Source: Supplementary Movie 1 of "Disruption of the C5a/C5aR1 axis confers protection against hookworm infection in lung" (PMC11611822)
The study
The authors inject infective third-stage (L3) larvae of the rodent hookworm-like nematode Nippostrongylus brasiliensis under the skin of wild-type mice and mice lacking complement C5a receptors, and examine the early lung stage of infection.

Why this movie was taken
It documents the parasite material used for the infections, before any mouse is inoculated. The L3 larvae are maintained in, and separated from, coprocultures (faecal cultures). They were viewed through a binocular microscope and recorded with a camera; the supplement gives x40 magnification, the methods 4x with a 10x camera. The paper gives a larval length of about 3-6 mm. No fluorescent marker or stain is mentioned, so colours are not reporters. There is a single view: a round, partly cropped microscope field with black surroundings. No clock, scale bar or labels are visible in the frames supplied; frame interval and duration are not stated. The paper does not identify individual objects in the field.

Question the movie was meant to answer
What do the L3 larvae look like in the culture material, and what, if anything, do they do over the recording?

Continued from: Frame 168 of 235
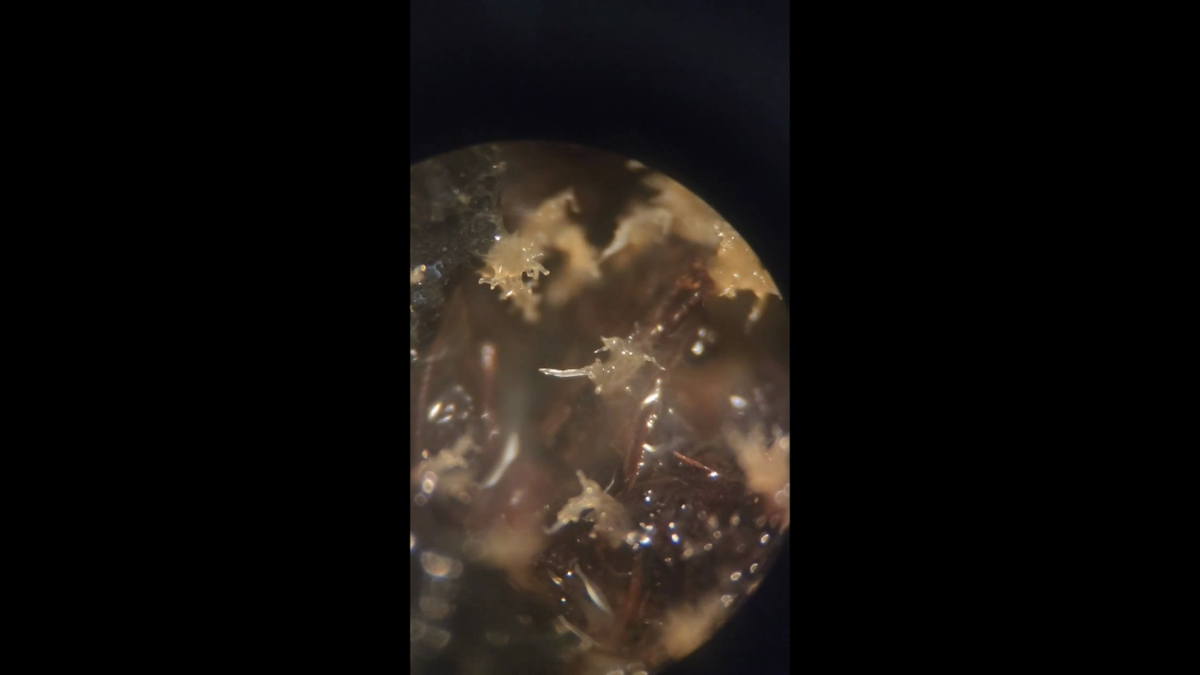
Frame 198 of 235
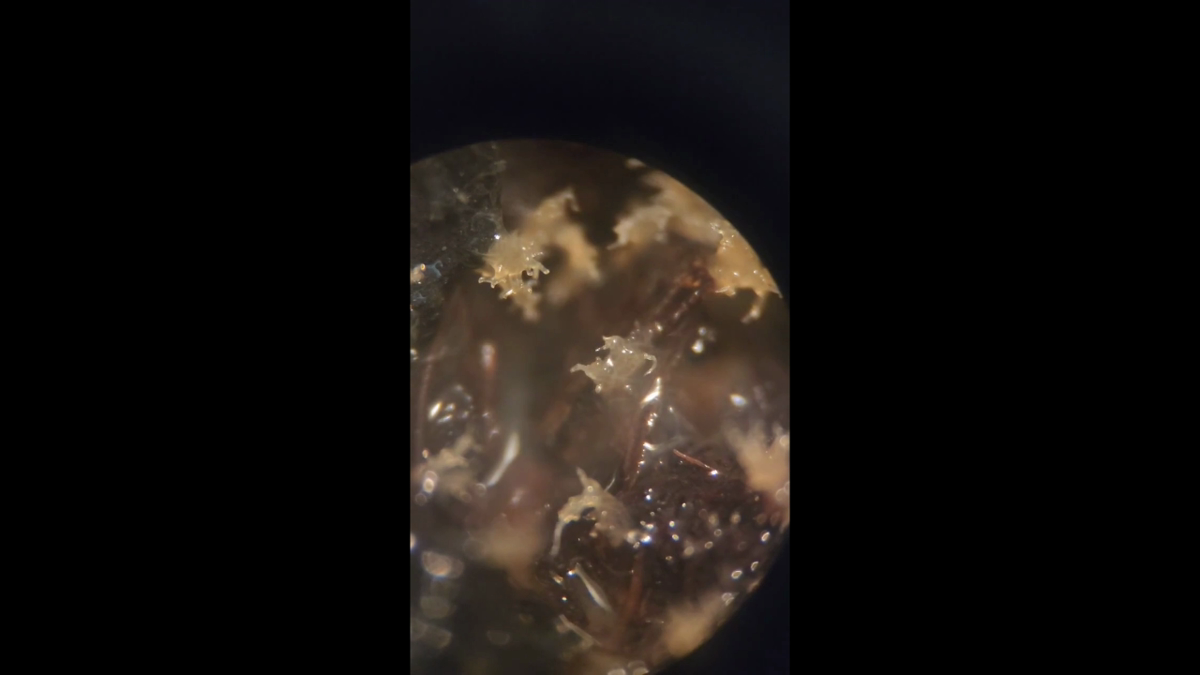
The bridge between the upper clumps breaks at its left-hand end, so larvae from the left-hand bundle probably go with the right-hand clump. Its tapered tip leaves the left-hand clump early in this interval and draws back toward the right-hand clump, leaving a clear gap, and no long bundle springs back to the left. Larvae shortening their bends and the joined film pulling inward could both drive this. Blur prevents counting which bodies moved.

The paired larvae on the middle clump keep working together and apart. Their outstretched stalk lifts and hooks upward, the tips spring into a Y and soon close again. The pair then curls back until it forms a short stubby hook standing beside the clump, with a notch still visible between them, before the hook turns over and points outward again. Because the pair does not clearly lie down on the wet mass, this does not test whether muscle can overcome capillary adhesion. The repeated splitting again shows that the film holds the larvae together only reversibly.

The larva on the middle clump's opposite shoulder curls into a hook, while the deeper arm drops, swings sideways, curls and drops again. Each group keeps its own timing.

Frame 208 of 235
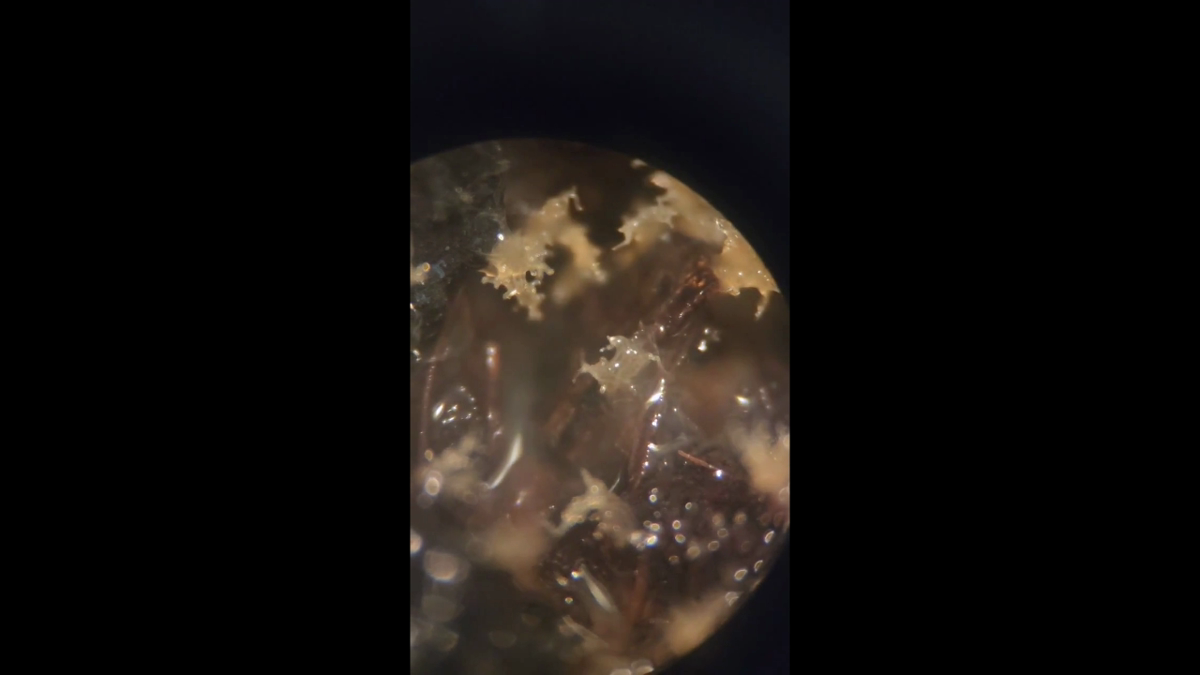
The larva on the middle clump's shoulder, opposite the paired larvae, uncurls and reaches down to the wet plant fragment, apparently bridging the two. It holds its hook at first, then straightens quickly until its tip meets the bright water film on the fragment, and finally swings outward, though it fades as focus shifts. The inner-side muscle probably relaxes while the opposite side shortens, with internal pressure helping to straighten the body. Touching a new wet surface is how a waving larva could transfer, but its base stays attached and no crossing is seen; overlap in depth could also mimic contact.

The deeper arm lifts from hanging to nearly sideways and turns its tip up, another reversal of its bend. The paired larvae remain a short projection, whose tips part briefly before it bends downward.

Focus begins to return to the upper clumps and confirms a real gap. The long bundle is missing from the left-hand clump, while the right-hand clump's arm looks bulkier and bears a slender free tip. This supports larvae having moved across when the bridge parted, although some could have folded back on the left.

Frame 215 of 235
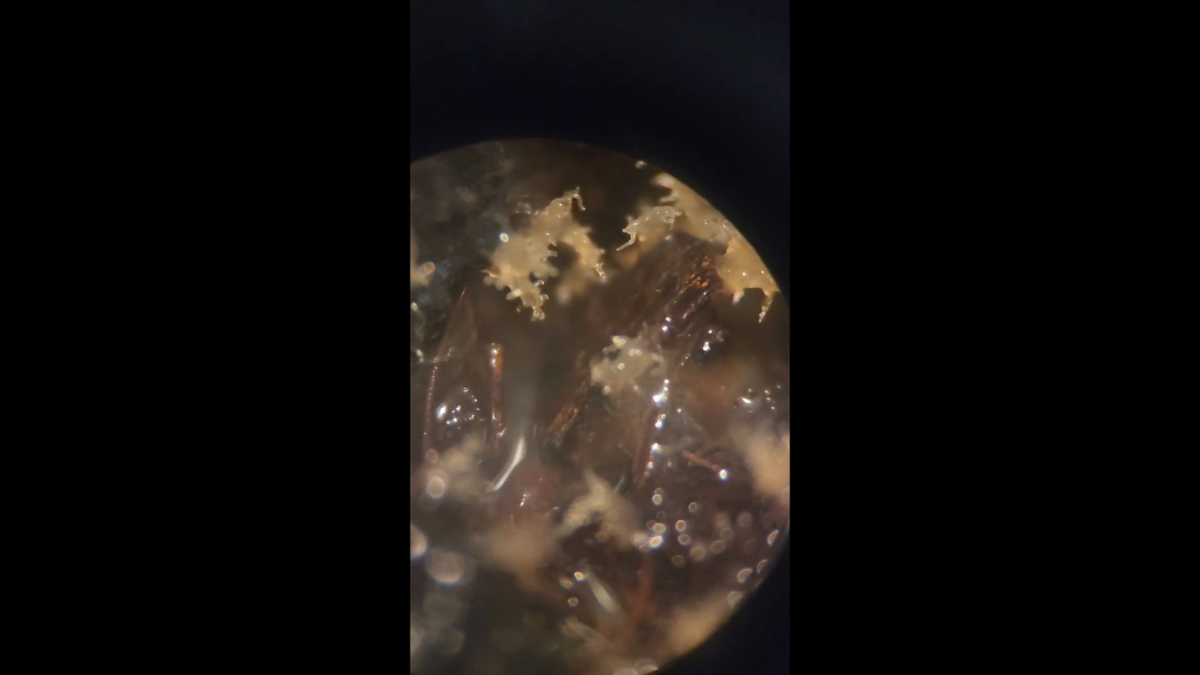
The paired larvae on the middle clump curl back toward it a second time, this time downward, so extending and curling is a repeated posture cycle for this pair. Their short outstretched projection first turns its tip down, then hooks inward, and finally rounds against the clump until only a blunt bump remains. The curl begins while this clump is still fairly sharp, so it is real, although focus then moves toward the upper clumps and hides the final contact. The curl forms before the tips reach the wet mass, so muscle shortening along the inner side probably drives it, with capillary adhesion at most helping at the end.

The deeper arm loses its upturned tip and droops slightly, but blur makes the size of that change uncertain. The larva near the plant fragment is too blurred to show whether it stayed in contact.

On the upper clumps, sharper focus shows the outcome of the broken bridge. The left-hand clump now ends in a few short beaded tips where the long bundle hung, while the right-hand clump's arm has become a broad, smooth pale lobe with a slender tip. The gap between them persists, and little bending is seen there.

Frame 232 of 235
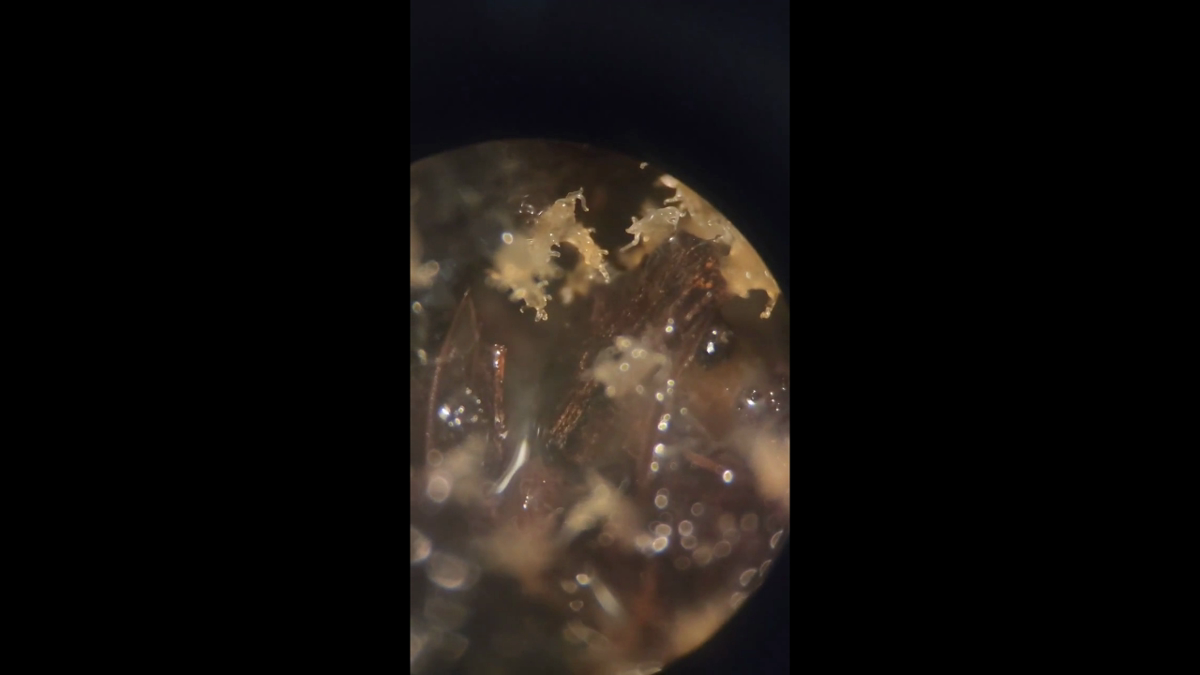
The deeper arm swings quickly down from its sideways reach, hangs with its tip bent inward, then straightens and lifts back more slowly. Its base stays attached, so this again fits alternating muscle shortening on opposite sides. Its apparent shortening late in the lift is probably the arm tilting along the line of sight, since a larva's cuticle and internal pressure limit real length change.

On the middle clump, a small upturned hook reappears where the paired larvae had rounded against it, probably the same pair coming free, so contact does not seem to trap them. It then swings back and by the end arches faintly over the clump's upper edge. The larva on the opposite shoulder is looped early on, then opens outward. It has therefore probably come away from the plant fragment, making its earlier reach a touch at most rather than a transfer.

The tip of the right-hand clump near the field's edge curls round into a blunt hook. In sharp focus, the right-hand clump's pale lobe covers about twice the area its thin arm did before the bridge formed, while the pale bundle area at the left-hand clump has fallen to about a third. Larvae have therefore very probably passed from the left-hand clump to the right-hand one, although bodies cannot be counted. This supports live, motile inoculum, but cannot show infectivity.

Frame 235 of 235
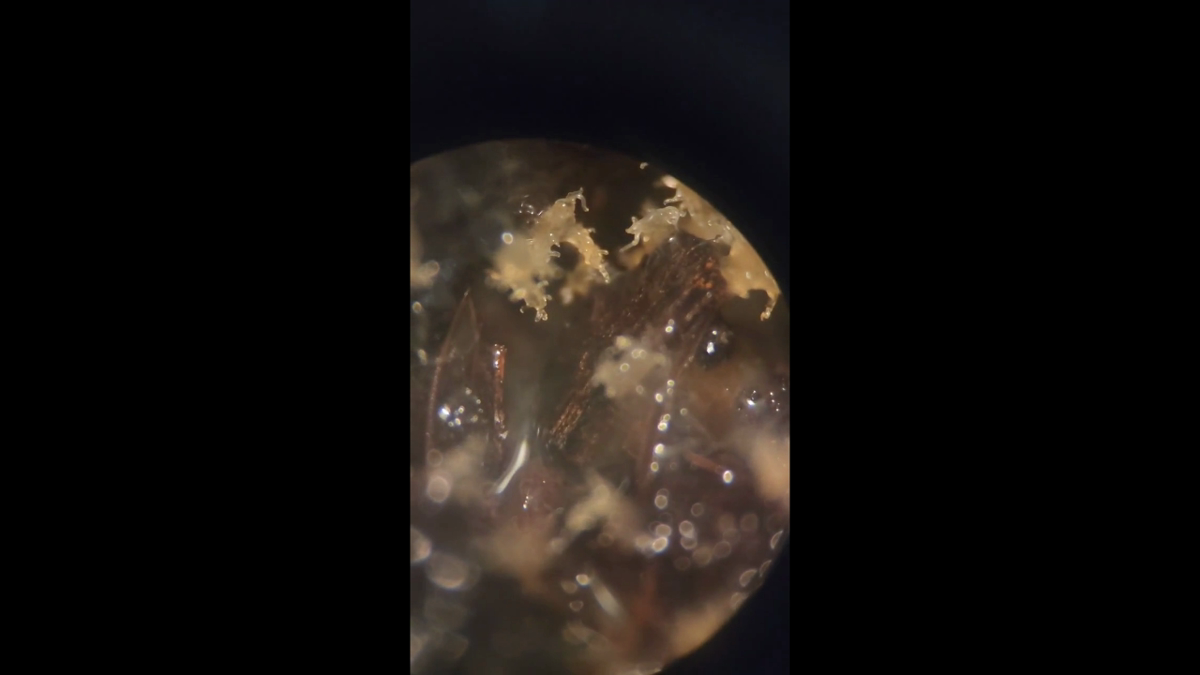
Most larvae hold almost the same postures over these last few frames, so this is too short a span to judge whether waving has slowed. The larva on the middle clump's shoulder tilts slightly down toward the plant fragment, which would fit continued muscle bending, though blur leaves this uncertain. The paired larvae stay faintly arched over the clump's upper edge, and the upper tips scarcely change. The deeper arm's end comes back into view in the last frame, so that group is still moving.

Taken together, the recording shows aggregated larvae whose anchored bodies bend, curl and re-extend, with neighbours keeping different timing. Reversible splitting of shared stalks best fits several worms held by a water film and moved by their own body-wall muscles. One bundle touched a neighbouring clump, merged with its strand and was very probably carried across when the bridge parted at its original end. The behaviour resembles nictation, reported as frequent in this species on textured surfaces (PMC4133384), though what triggers it here is untested. The larval stage rests on the authors' description, because no internal anatomy is resolved.

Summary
Nematode larvae, reported as L3s, stay anchored in wet clumps on faecal debris while their free ends bend through the air. Body-wall muscle working against internal pressure and cuticle probably drives each swing, and water films probably hold neighbours together in bundles. With no clock, times are frame numbers.

Between frames 1 and 31, tips bend independently while plant fragments stay still. By about frame 58, one larva has folded onto the left-hand clump. The thick bundle hanging from that clump is linked from the start, by a narrow neck, to a thinner strand from the right-hand clump. It curves outward by frame 68, lifts, and from frame 98 sweeps up along that strand. The gap between them closes between frames 106 and 107. By about frame 121 they form one straight band, which thins from the left after frame 156, leaves the left-hand clump by about frame 174, and draws back to the right-hand clump.

From frames 115 to 232, the deeper arm repeatedly curls and uncurls. The middle clump's pair splits by frame 138, rejoins by frame 142, splits again near frame 182, curls up and then down, and re-emerges. Frames 232–235 are nearly still.

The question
The movie answers this partly. The larvae appear as pale, slender, curved projections from knobbly clumps, often bundled so that they look branched (frames 1, 68). Motility is clear: projections wave, hook, curl and re-extend from fixed bases, with neighbours moving differently (frames 1–31, 98, 115–138, 198–232). This resembles nictation, common in this species in other work (PMC4133384), and the material is alive.

Other parts remain open. No individual is visible from end to end and there is no scale bar. The stated 3–6 mm is doubtful for L3s: published infective larvae are about 0.5–0.75 mm, and 3–6 mm is close to adult length (PMC11799119). The longest stalk here spans about a tenth of the field's diameter. Internal anatomy is unresolved, so stage and species rest on the authors. The movie cannot show rates, purity, the fraction alive or infectivity, and says nothing about C5a receptors.

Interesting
1. Bundled larvae swing as a unit, yet their tips part and rejoin (frames 25–49, 92–98, 128–142, 182). The hanging bundle is more than twice as wide as a single larva. Bundling might lengthen reach or slow drying. I am confident that several bodies are involved, but not of any benefit. High-magnification imaging at controlled humidity, comparing reach and survival of single and bundled larvae, would test this.

2. A bundle very probably changed clumps. After the bridge parts, the pale bundle area at the left-hand clump is about a third of what it was, while the right-hand clump's thin arm has become a lobe of about twice its former area (frames 98, 226). The one-frame closure suggests that coalescing water films did part of the work. I am fairly confident that larvae crossed, less so of how many, since blur covers the transfer and some could have folded back. Clumps of differently labelled larvae, filmed at several focal depths, would show exchange directly.

3. A short hooked larva at the top of the left-hand clump keeps one shape whenever it is in focus, from frame 1 to frame 235, beside a free larva that waves and folds by frame 58. It may be dead, quiescent, dried in place or an empty cuticle. Confidence that it is immobile is high, but in the cause low. Longer timed recordings with controlled heat and humidity, plus a viability stain, would separate these.

